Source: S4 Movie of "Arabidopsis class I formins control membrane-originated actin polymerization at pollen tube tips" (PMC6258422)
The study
Formins are proteins that start and elongate actin filaments. The authors study two class I formins, AtFH3 and AtFH5, in Arabidopsis thaliana pollen tubes, using T-DNA insertion mutants and live imaging of actin and of transport vesicles.

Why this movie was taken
It belongs to a photobleaching (FRAP) set comparing vesicle dynamics in wild type, fh3-1, fh5-2 and the double mutant. This one shows a pollen tube of the fh3-1 fh5-2 double mutant, which carries knockout alleles of both genes, germinated in vitro on solid medium. Green is YFP-RabA4b, which marks transport vesicles, expressed from the Lat52 promoter. The apical and subapical regions were bleached by laser for 3 s, then recovery was recorded by confocal microscopy. Single panel; images every 2 s; the printed clock runs from -6 s to 192 s, negative times presumably being before bleaching. Played at 10 frames per second. Scale bar 10 µm.

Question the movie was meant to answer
How does the YFP-RabA4b signal in the tip region change over time after bleaching in this double mutant?

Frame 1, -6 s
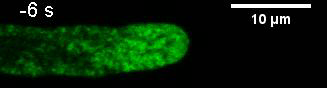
A pollen tube grows only at its tip, where secretory vesicles fuse with the plasma membrane to deliver new membrane and wall material. In normal tubes, myosins carry vesicles forward along cortical actin cables right to the tip, while finer inner filaments in the apex hinder their drift back toward the shank (PMC7744591). Class I formins, usually membrane-anchored, can build filaments from the cell surface. This double mutant lacks both AtFH3 and AtFH5. Actin is not labelled here, but in the companion actin movie of this genotype shank cables persist while the dome holds few of the dense filaments seen in wild type, so the apex is probably the weak point.

Before bleaching, the tube still concentrates its RabA4b vesicles at the front: YFP-RabA4b is densest through roughly the last 9-10 µm and thins to scattered puncta, probably single compartments or small clusters, in the shank. The vesicles fill the apical dome almost from side to side, mottled rather than forming a crisp inverted cone. The wild-type tube of this set packs its pool into about the last 6-7 µm. Losing both formins has therefore not abolished tip accumulation, though here the pool reaches further back. Bleaching will darken this pool, so returning signal should report unbleached vesicles arriving from behind, and its path may hint at the route. The medium just ahead of the tip is empty, a reference for any later growth.

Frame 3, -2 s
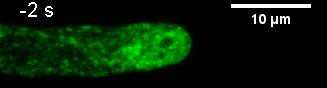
The double mutant is still growing and its vesicles are still moving before the bleach. The tip edge advances in two similar steps, about 0.3 µm in 4 s while the flanks behind it hold their place, so this is probably true extension at roughly 5 µm/min, though so short a run gives only a rough rate. Exocytosis at the apex therefore seems to continue without AtFH3 and AtFH5.

The apical RabA4b pool keeps its overall extent but reshuffles internally, and a dense patch gathers at its rear, near the tube's midline. Shank puncta also rearrange too much to track from one image to the next, so neither direction nor route can be read yet. Two rounded, vesicle-poor spots now sit within the dome, the larger over 1 µm across and preceded by a dark slit nearby. They are probably unlabelled organelles, such as small vacuoles or mitochondria, displacing vesicles; wild-type apices usually exclude large organelles, but this brief appearance cannot be pinned on formin loss.

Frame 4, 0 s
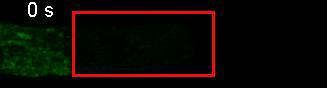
The laser has erased the YFP label from the tip, but the vesicles themselves are probably still there. Bleaching destroys the fluorophore, so dark RabA4b vesicles can go on moving and fusing unseen. Signal is almost gone from the last 15 µm or so of the tube, covering the whole apical pool and several micrometres of subapex, and only a ghost of the dome remains. This near-black start means that almost any later brightness must be imported.

The adjoining shank still carries puncta and short streaks, some aligned with the tube axis, and it looks slightly dimmer than before, perhaps from stray laser light or exchange with the bleached zone. These compartments are the nearest labelled supply. Most recovery should come from vesicles travelling forward, though cytosolic YFP-RabA4b could also diffuse in and load onto dark membranes. No labelled vesicle has visibly entered yet, and the dome is too faint to judge growth.

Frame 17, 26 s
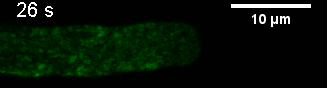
The double mutant is refilling its tip with labelled vesicles, first along the cell flanks and then inward. By 4 s RabA4b compartments have run about 5 µm past the bleach edge along one flank, at least about 1 µm/s. This is too directed and lopsided for diffusion alone, so it is probably myosin transport on cortical actin that survives without AtFH3 and AtFH5. The opposite flank gets a weaker supply.

Bright clusters then linger at the shoulder, roughly 10 µm behind the apex, until about 18 s, while the dome gains only faint, diffuse signal. Between 18 and 26 s label spreads across the subapex and into the dome, but the last 5 µm stay only about two-thirds as bright as the 5 µm behind them. Delivery to the shoulder is therefore fast and passage to the apex slower. The wild-type tube of this set does the reverse: by 26 s its apex already outshines its subapex by about 1.3-fold. In wild type, vesicles run straight to the tip along apical cortical cables (PMC7744591), so loss of such tracks could explain the lag here, although actin is not seen and this is one tube of each genotype.

The tip gains only about 0.4 µm from 4 to 26 s, near 1.1 µm/min, well below its rate before the bleach. Growth has slowed, perhaps from laser stress or one of the slow spells usual in tip growth.

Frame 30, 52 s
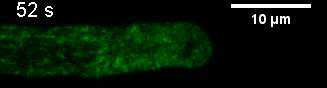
The double mutant is rebuilding its apical RabA4b pool, with the apex trailing the subapex throughout. From 30 to 38 s vesicle clusters collect 10-12 µm behind the apex, mostly on one flank, and spread inward. Over the same time the dome brightens steadily, by about a third since 26 s, but stays near 0.7 of the brightness of the subapex, so vesicles leak forward continuously rather than waiting behind a barrier. The clusters then disperse as label rises across the subapex from 44 s, strongest along the opposite flank. Supply thus probably comes in bursts that alternate between flanks, and some vesicles may turn inward before reaching the apex, consistent with, but not proof of, weak apical actin guidance.

By 52 s the dome is clearly labelled, with a thin brighter rim at the apex around a vesicle-poor patch that has stood about 2.5 µm behind the tip since about 44 s, possibly an organelle. The rim suggests vesicles reaching the apical cortex, though fusion itself is not resolved.

The tip advances about 1.5 µm, roughly 3.5 µm/min, mostly after 38 s, when it reaches nearly 5 µm/min. Growth therefore recovers from the slow spell before 26 s; some apparent acceleration may reflect a brighter edge.

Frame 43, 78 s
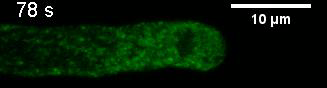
The double mutant has restored a forward-weighted RabA4b pool, and label now reaches the foremost dome. At 56 to 66 s the subapex is still better labelled than the apex. By 78 s the last 5 µm are about nine-tenths as bright as the subapex, while the shank thins to scattered puncta. Apical label passes half of its eventual rise at about 64 s, against about 30 s in the wild-type tube of this set. AtFH3 and AtFH5 are therefore not strictly required for apical refilling, but it looks slower without them; one tube of each genotype cannot settle this.

The vesicle-poor patch grows distinct from 62-64 s, reaching 2-3 µm across. It sits about 2.5 µm behind the tip until 68 s, then slips back to about 5 µm by 78 s. Tip advance explains only part of this; the patch also moves rearward, probably a vacuole or other large organelle in backward-streaming cytoplasm, with labelled vesicles filling the space ahead.

The tip extends about 1.6 µm, near 3.7 µm/min, so growth keeps up with the previous interval. The new dome bulges slightly on one flank beyond a shallow neck, suggesting uneven wall expansion there.

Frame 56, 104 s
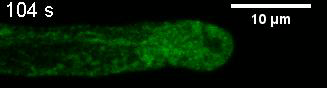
The double mutant now holds its refilled RabA4b vesicles in a compact apical pool. Label becomes more even across the last 10-12 µm, with a clearer rear border against the darker shank, so the tube can still retain vesicles at the front without AtFH3 and AtFH5. That pool is still longer than the 6-8 µm one in the wild-type tube at this time, so retention may be looser. By 104 s shank compartments line up in axial streaks, one leading from the tube interior to the rear of the pool. These probably follow surviving actin cables, but could carry forward supply or return flow.

The vesicle-poor patch narrows, breaks into pieces toward one flank by 86 s and is lost by 90 s. A separate one opens near that flank, a little over 2 µm behind the tip, by 92 s and persists as the tip advances. Such repeated gaps suggest that unlabelled organelles keep entering the apex, or passing through the focal plane, rather than one fixed obstacle.

The tip gains only about 1 µm, near 2.3 µm/min, so growth slows although the vesicle pool is replenished. The neck stays put, as expected when extension is confined to the dome.

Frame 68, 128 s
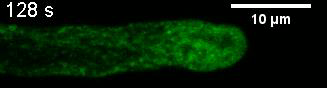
The double mutant now keeps growing on a refilled pool, and its vesicles hold station behind a moving tip. The tip advances about 1.6 µm, mostly after 108 s, so growth returns to roughly 4 µm/min and the earlier slowing was temporary. The RabA4b pool moves forward with it, and its rear border advances faster than the tip, closing up toward the fixed neck, so the pool shortens from about 12 to 10-11 µm. Apical label still climbs by about 15% while the subapex stays level, and by 128 s the two are equally bright. Label exchange in the subapex is therefore nearing a balance between arrival, fusion and return, with the apex catching up last.

The vesicle-poor patch repeats its earlier path: between 104 and 112 s it slides back more than 1 µm along the midline, then breaks up by 116 s, while vesicles fill the dome ahead. Another gap opens 2-3 µm behind the tip by 124 s and lengthens around a dense vesicle core by 128 s. This recurrence is consistent with rearward flow through the tube centre, probably carrying unlabelled organelles. The axial shank streak disperses by 112 s, and the pool's rear border blurs at times.

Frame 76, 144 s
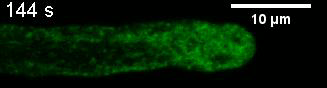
The double mutant's apical cytoplasm is turning over sideways as well as rearward, while its RabA4b pool stays near steady state. The gap seen at 128 s condenses by 130 s into one vesicle-poor patch about 2.5-3 µm behind the tip, nearer one flank. It stretches into an oblique slit about 3 µm long by 134 s, rounds up at the midline by 138 s and lies near the opposite flank by 142 s, having slipped back about 1 µm. The vesicle mass therefore swirls across the dome rather than only flowing back along the midline. Such deformation fits a soft organelle, probably a small vacuole, better than a mitochondrion. The wild-type tube's apical 5 µm shows no comparable patch after bleaching, and the two single mutants show only small or brief ones. In wild type the apical actin array bars large organelles from the tip (PMC7744591), so a leaky barrier is the likely reason, although one tube of each genotype and focal position leave this open. A second small gap opens nearer the tip by 144 s.

Shank compartments line up again by 144 s into a band along one flank that joins the pool's rear, probably another cortical supply burst. The tip gains about 1 µm at a steady 3.5-4 µm/min, so the swirling does not interrupt growth.

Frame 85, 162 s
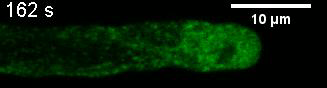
The double mutant keeps its RabA4b pool near steady state, while the vesicles inside it split into an apical layer and a denser core. The gap near one flank narrows and almost closes by 154 s. A crescent about 3 µm behind the tip then opens by 156 s, roughly parallel to the dome, and darkens by 158 s. By 162 s it has condensed into one patch about 4 µm back. The vesicles ahead probably form a layer at the growing cortex, with unlabelled organelles or vacuole deforming between layer and core, though movement through the focal plane could contribute.

The flank band seen at 144 s disperses by 150 s, as expected of a brief supply burst. From 156 s, an oblique line of compartments instead joins the pool's rear near the midline to the shank flank. It probably follows a surviving actin cable, carrying either supply or return. The pool's rear border sharpens again, so compact retention recurs.

The tip gains only about 0.7 µm, near 2.5 µm/min: growth slows again despite a full pool, so vesicle abundance alone does not set its rate.

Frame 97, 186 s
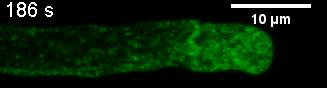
The double mutant sustains steady growth on a full, churning RabA4b pool, but its new wall expands unevenly. The tip gains about 1.7 µm in even steps, near 4.2 µm/min, so the slowing before 162 s was again temporary. From about 178 s, the new dome swells toward one flank, leaving a second shallow neck several micrometres ahead of the first, which stays put. Such repeated swelling suggests that secretion or wall yielding varies around the dome, but one tube cannot tie this to formin loss.

The vesicle-poor patch breaks up by 166 s, leaving small gaps about 6 µm back at 168-170 s that mostly fill by 174 s. The layer-and-core split was therefore transient, and for the next several seconds no large gap interrupts the dome. Apical label edges up, so the last 5 µm become slightly brighter than the subapex. The pool's rear border sharpens at 182 s. By 186 s, a curved band of RabA4b compartments reaches inward from one flank about 10 µm behind the tip, beside a vesicle-poor pocket. The band may be vesicles turning along an actin cable or crowding around an organelle; its direction of movement is unresolved.

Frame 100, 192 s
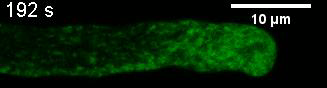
The double mutant ends the recording with a labelled RabA4b pool that is still exchanging with the shank. The curved band seen at 186 s straightens by 188 s as its inner end swings back more than 1 µm, then breaks up, leaving oblique strands and a softer rear border by 192 s. This could be vesicles turning inward from the flank and returning along a surviving actin cable, or the cable itself swinging; single vesicles cannot be followed. Labelled compartments along the opposite flank could renew supply.

Small gaps open near the swollen flank at 188 s, merge by 190 s about 3 µm behind the tip, then shift sideways and slightly forward by 192 s, again fitting a soft organelle in swirling cytoplasm.

The tip gains about 0.4 µm, so growth continues. With roughly 10 µm added since bleaching, fusion has probably consumed many bleached vesicles, helping recovery. The apex has regained about three-quarters of the signal it lost. The wild-type tube of this set reaches a similar fraction and grows as fast after bleaching, near 3.2 µm/min. Refilling and growth therefore persist without AtFH3 and AtFH5 in this tube; the differences lie in the slower, subapex-first refilling and the longer, gap-ridden pool.

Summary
The pollen tube grows by fusing secretory vesicles with the plasma membrane at its tip. Before bleaching, the fh3-1 fh5-2 tube concentrated RabA4b vesicles in the last 9-10 µm, a longer pool than the 6-7 µm one in the wild-type tube of the same set. At 0 s the bleach left about the last 15 µm nearly dark. By 4 s labelled compartments had run forward along one flank, probably by myosin on surviving cortical actin. Bursts then alternated between flanks 10-12 µm behind the tip while the dome brightened steadily but lagged. The apex nearly matched the subapex by 78 s and equalled it by about 128 s. A compact pool stood at the front by 104 s and shortened to about 10 µm by 162 s, while vesicle-poor patches formed, shifted and dispersed within it. The tube grew about 11 µm in all, averaging 3.4 µm/min with slower and faster spells, so neither tip accumulation nor growth strictly requires AtFH3 and AtFH5 in this tube.

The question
After the bleach, RabA4b signal returns from the rear forward. Half of its eventual rise is passed at about 10 s in the zone 10-15 µm behind the tip, 42 s at 5-10 µm, and 64 s in the last 5 µm. Apical signal regains about 15% of what was lost by 26 s, 45% by 78 s, 65% by 128 s and 75% at the end, flattening but still creeping up. The wild-type tube passes its apical half-rise at about 30 s, its apex outshines its subapex from the first 10 s onward, and it ends at a similar 76%. The mutant's recovery is thus slower and reversed in order rather than smaller. The fh3-1 tube was also slow (about 56 s), but both single mutants refilled with the apex at least as bright as the subapex for most of the time. Clear frames are -6, 0, 26, 78, 128 and 192 s. The movie answers its question well for this tube, but with one tube per genotype, slightly different bleach zones and compressed images, the comparison is suggestive only.

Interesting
First, vesicles reach the subapical shoulder within seconds but fill the apex last, whereas the wild-type apex leads. In wild type, cortical cables carry RabA4b vesicles straight to the tip and inner filaments hinder their return (PMC7744591). The companion actin movie of this genotype shows shank cables but few filaments in the dome. Loss of the apical tracks and barrier is therefore a likely cause. I am sure of the order in this tube, less so of the cause. Imaging RabA4b with an actin marker in the same tubes of all four genotypes would test it.

Second, vesicle-poor patches repeatedly appear 2-5 µm behind the tip, slip rearward or sideways and deform. They occupy the apical 5 µm in about three-quarters of frames after 60 s, never in the wild-type tube and only briefly in the single mutants. They could be small vacuoles entering an apex whose actin no longer bars large organelles. The recurrence is clear, but their identity is a guess, and focal drift could contribute. A tonoplast marker with z-stacks would test it.

Third, growth swings between about 1 and 5 µm/min. It is slow just after the bleach and again around 85-105 and 145-162 s, when the pool is well filled, and the dome swells toward one flank from 178 s. Fusion or wall yielding, rather than vesicle supply, may then set growth. My confidence is moderate for the rate changes and shape, low for the mechanism. Imaging an exocytosis reporter and pectin dye during longer growth would test it.

